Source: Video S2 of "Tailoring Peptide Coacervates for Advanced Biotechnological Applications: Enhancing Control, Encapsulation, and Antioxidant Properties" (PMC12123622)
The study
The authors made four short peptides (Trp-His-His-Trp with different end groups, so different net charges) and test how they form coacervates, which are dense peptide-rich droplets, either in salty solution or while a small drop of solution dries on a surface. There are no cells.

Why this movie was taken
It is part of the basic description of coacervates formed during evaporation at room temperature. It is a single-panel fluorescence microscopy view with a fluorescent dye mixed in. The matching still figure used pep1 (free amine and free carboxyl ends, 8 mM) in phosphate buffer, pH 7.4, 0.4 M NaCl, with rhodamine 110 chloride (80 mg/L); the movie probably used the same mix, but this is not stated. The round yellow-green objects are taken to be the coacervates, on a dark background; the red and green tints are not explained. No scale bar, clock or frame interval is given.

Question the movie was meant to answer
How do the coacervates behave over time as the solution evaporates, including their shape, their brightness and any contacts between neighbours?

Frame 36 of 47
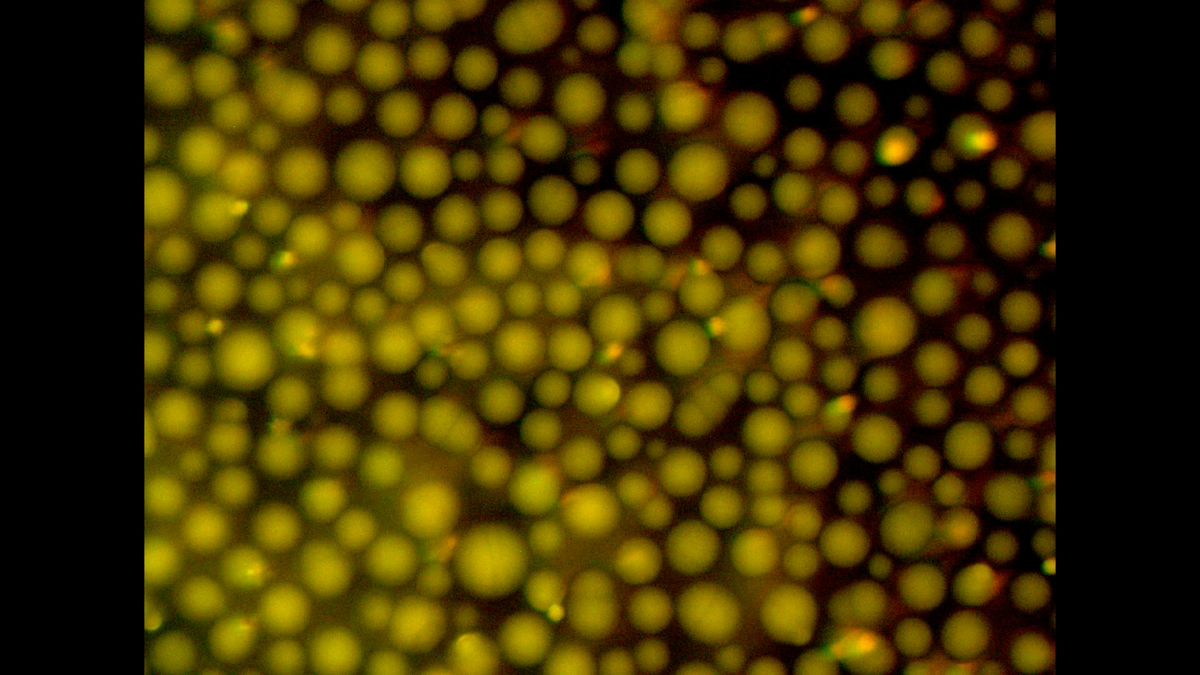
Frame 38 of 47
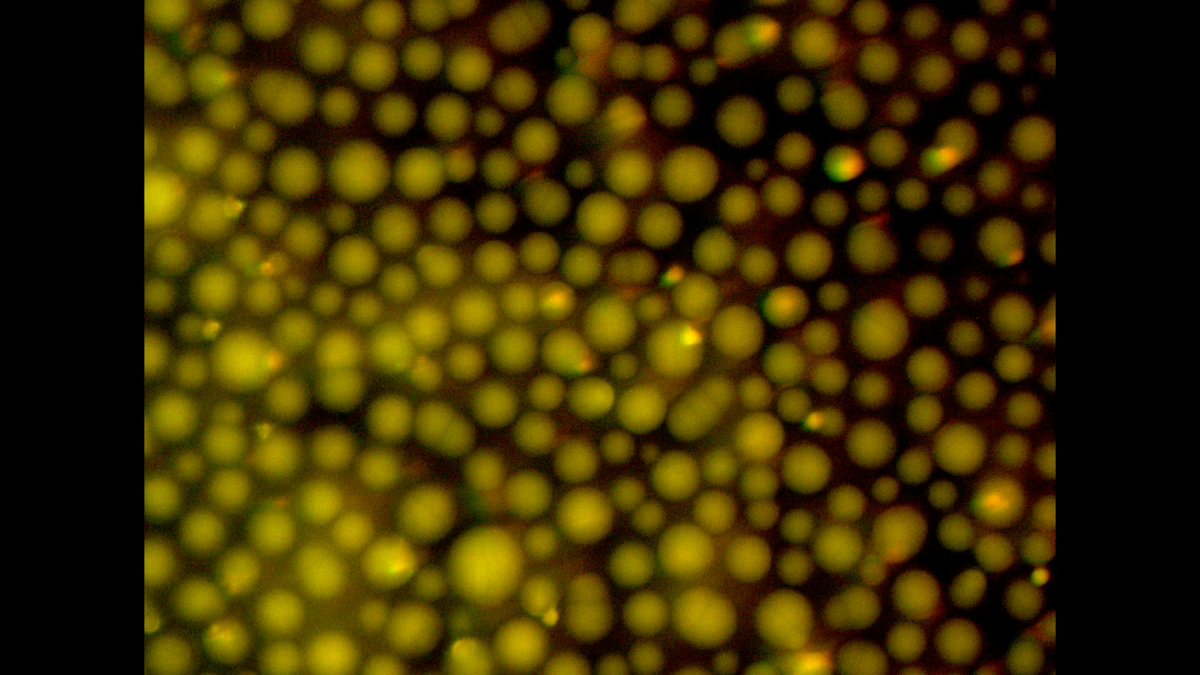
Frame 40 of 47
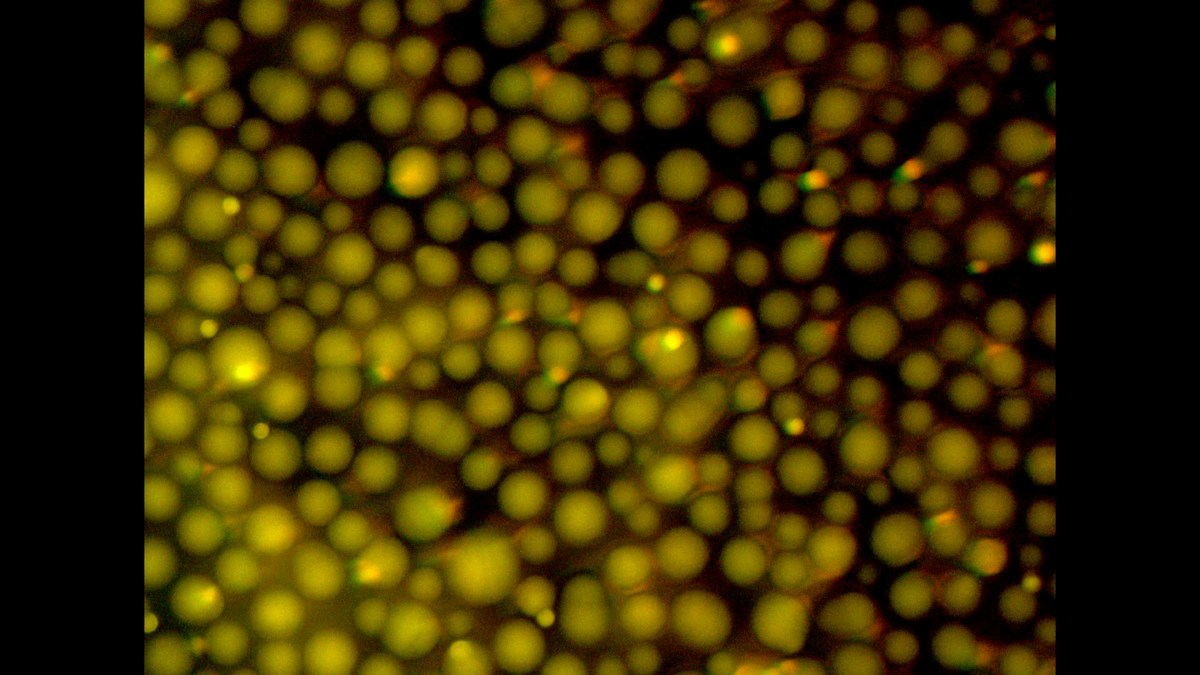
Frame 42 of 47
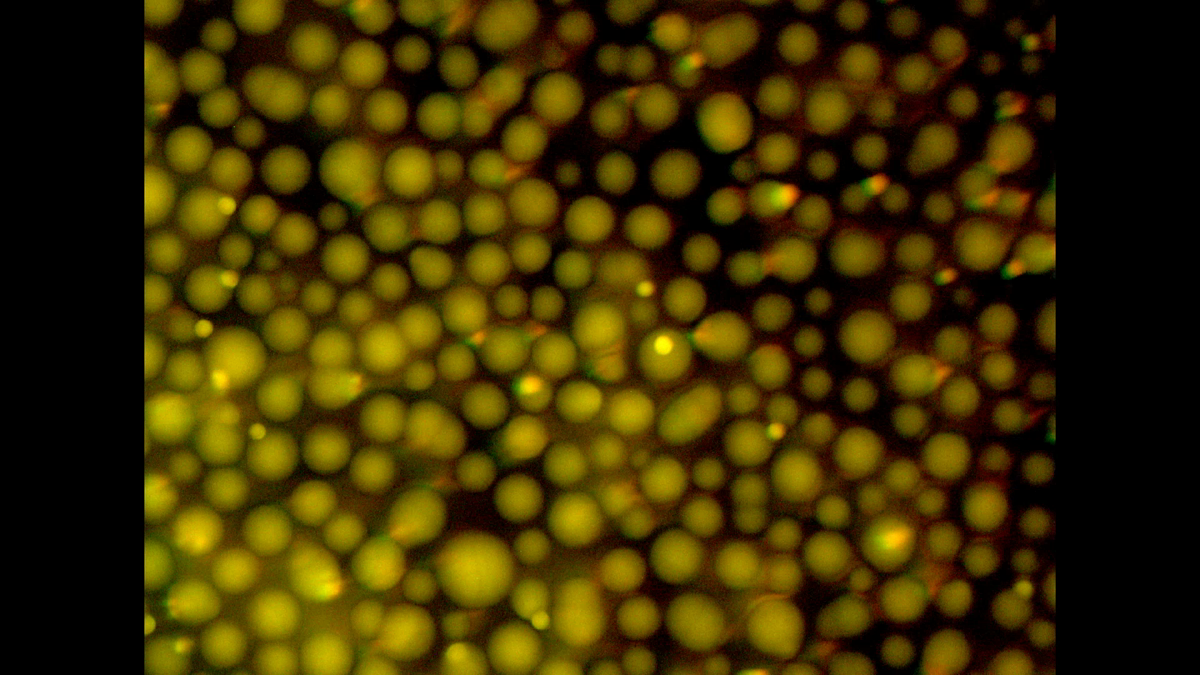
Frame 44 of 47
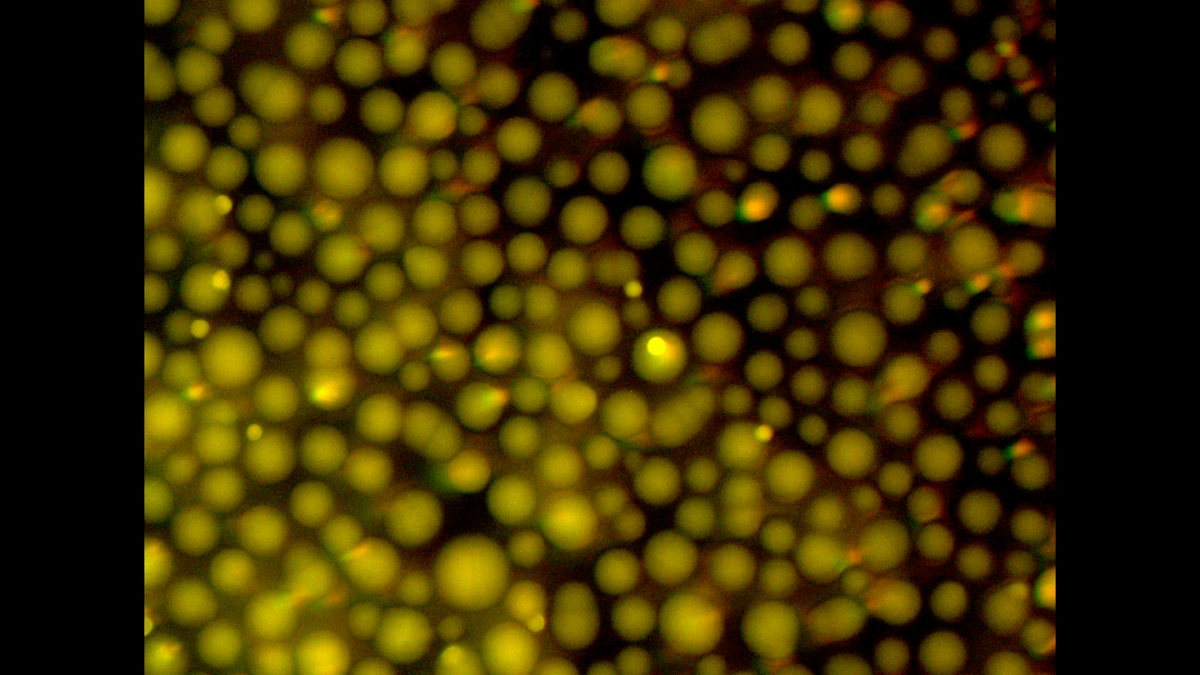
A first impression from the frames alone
Specks slow down in open gaps too, so some may be sinking into the droplet layer rather than being caught by a host. The notes read the central bead's slowing as capture by its host. Two other specks follow a similar course over about frames 38-47. They move quickly, then slow toward the pace of the coacervates and become compact and sharp, although at least one sits mainly in the dilute phase between droplets. Slowing without an obvious host fits dense bodies settling from a faster liquid layer into the slow layer near the surface, where they also come into focus. Flow near a solid surface is normally slower than flow above it. If so, the central bead may simply have settled onto or beside its host, and rim beads may be specks that landed next to a droplet. The vertical movement is inferred because there is no depth information.

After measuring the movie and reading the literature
Drifting specks slow down even between droplets
In a drying drop packed with peptide droplets, seven tracked bright specks raced along and then slowed to the droplets' own creeping pace, and at least three of them did so in gaps, so being swallowed by one host droplet is not needed; whether they sank or simply lodged is untested.

The test that would decide this, height, cannot be run: the movie has no depth axis. What can be settled is the motion.

Small bright specks sweep leftward through a crowded field of coacervates, several times faster than the coacervates. Seven of eight hand-picked end-state beads could be followed back to a fast phase, and all seven fell to about the local droplet pace. They were picked because they end slow, so this is not a rate; a strict automatic search found three. Their final velocities roughly match the droplets', so they have joined a moving layer.

A host outline is not required. Slowing began outside every detected outline in four of seven and on one in three; only three of seven (C, D, E) stay clear by more than a bead radius while slow. The field is so dense that random points are equally close to a droplet, so contact can be neither shown nor excluded. Nor is an outline enough: the central speck crossed another droplet in frames 31-35 and left fast, although it did slow for two or three frames at that droplet's rim.

The evidence offered for sinking does not hold. Gap-only widths grew rather than shrank in five of six specks. Fast specks look smeared mainly because red and green are offset with speed, which I infer is sequential colour capture. Sharpness jumps at frames 30-31 and 39-40, probably refocusing, lie near several slowing onsets. Slowing takes one to six frames, too variable to separate sinking from snagging. Global slowing is unlikely: eight to twelve other tracks per frame stay fast in frames 39-45.

One event hints at layering. When the gap speck crossed a droplet in frames 33-34 the whole droplet brightened, as if seen through it, which would put the speck on the far side from the lens. Two population tests did not support this.

My reading is ordinary: edge-directed evaporative flow delivers small bodies to a slow, crowded raft. Lodging between neighbours (about 40%) and a change of height (about 30%) remain the main causes, both untested. The same trend appears in one of two other movies.

The paper describes the flow and draws small dots joining the layer. Fig. S3B shows similar beads, and Fig. S4 shows dried beads on rims and spheres below large coacervates, so the end arrangement is already pictured; the slowing is not reported in the passages read. The nearest paper opened, on sugary drops, shows particles joining a fixed edge layer. Only the moving coacervate raft is new here. A fast z-stack would decide.

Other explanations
1. Lateral lodging or sticking, about 40%. For: S1, S3 and E begin slowing on an outline; A, S2 and S3 end within a bead radius of one; end velocity matches neighbours; S1 slows at a rim in frames 30-32; Fig. S4 shows dried beads on rims. Against: C and D begin and finish slowing 10-17 px outside detected outlines, although C sits by a small dim droplet in the images.
2. Settling downward from a fast upper layer (part of the 30%), about 12%. For: wall-slowed flow. Against: S2 lit up the whole droplet it crossed at frames 33-34 (red disk sum 230-240 against 141-154; isolated gap flux about 26-34), a hint that it was on the far side from the lens. One event only; population tests failed (22 pairs, p = 0.35; 5 tracks, p = 1, control noise large).
3. One-host capture in all cases, 10%. For: S1 and B end inside outlines. Against: C, D, E.
4. Refocus, exposure or frame-interval artefact, 5%. Against: droplet speeds do not change with it, 8-12 fast tracks per frame persist through frame 45, and A, C, D and E begin slowing at frames 30, 32, 37 and 31. For: S1-S3 all begin at 40-41, next to the 39-40 sharpness jump, and A, C and E begin next to the 30-31 jump, so timing coincidence is not fully excluded.

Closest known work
Nearest opened: PMC6289994 (passages): near the edge of drying sugary drops, particles apparently above the focal plane kept moving while others moved slightly and became fixed in a solid-like edge layer. Same: mobile particles join an edge layer. Differs: the layer is fixed sucrose and flow there is inward; here it is a moving coacervate raft. What is left as new is only that case.
PMC4835725 (passages): capture by a descending air-liquid interface at fast drying; near 30 C it reports ordinary edge transport.
PMC9682619 (passages): review of evaporation-driven flow with a no-slip substrate; no coacervates.
PMC8160217 (passages): phase-separated compartments moved by Marangoni flow; no speck slowing in those passages.
PMC10847435 and PMC7483418: abstracts only.

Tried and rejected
Sharpening on slowing: contradicted in 5 of 6 specks. Gradual slowing as evidence for height: dropped, since durations span 1-6 frames. Brightening over droplets across tracks: not significant. Distance to droplets as a contact test: no discrimination against random points. Automatic settler search: only 3, and many tracks in a check followed the black side bars, so a check speed-class statistics are not used; the red/green correlation from it includes those static points. Bead B excluded for an unreliable link.

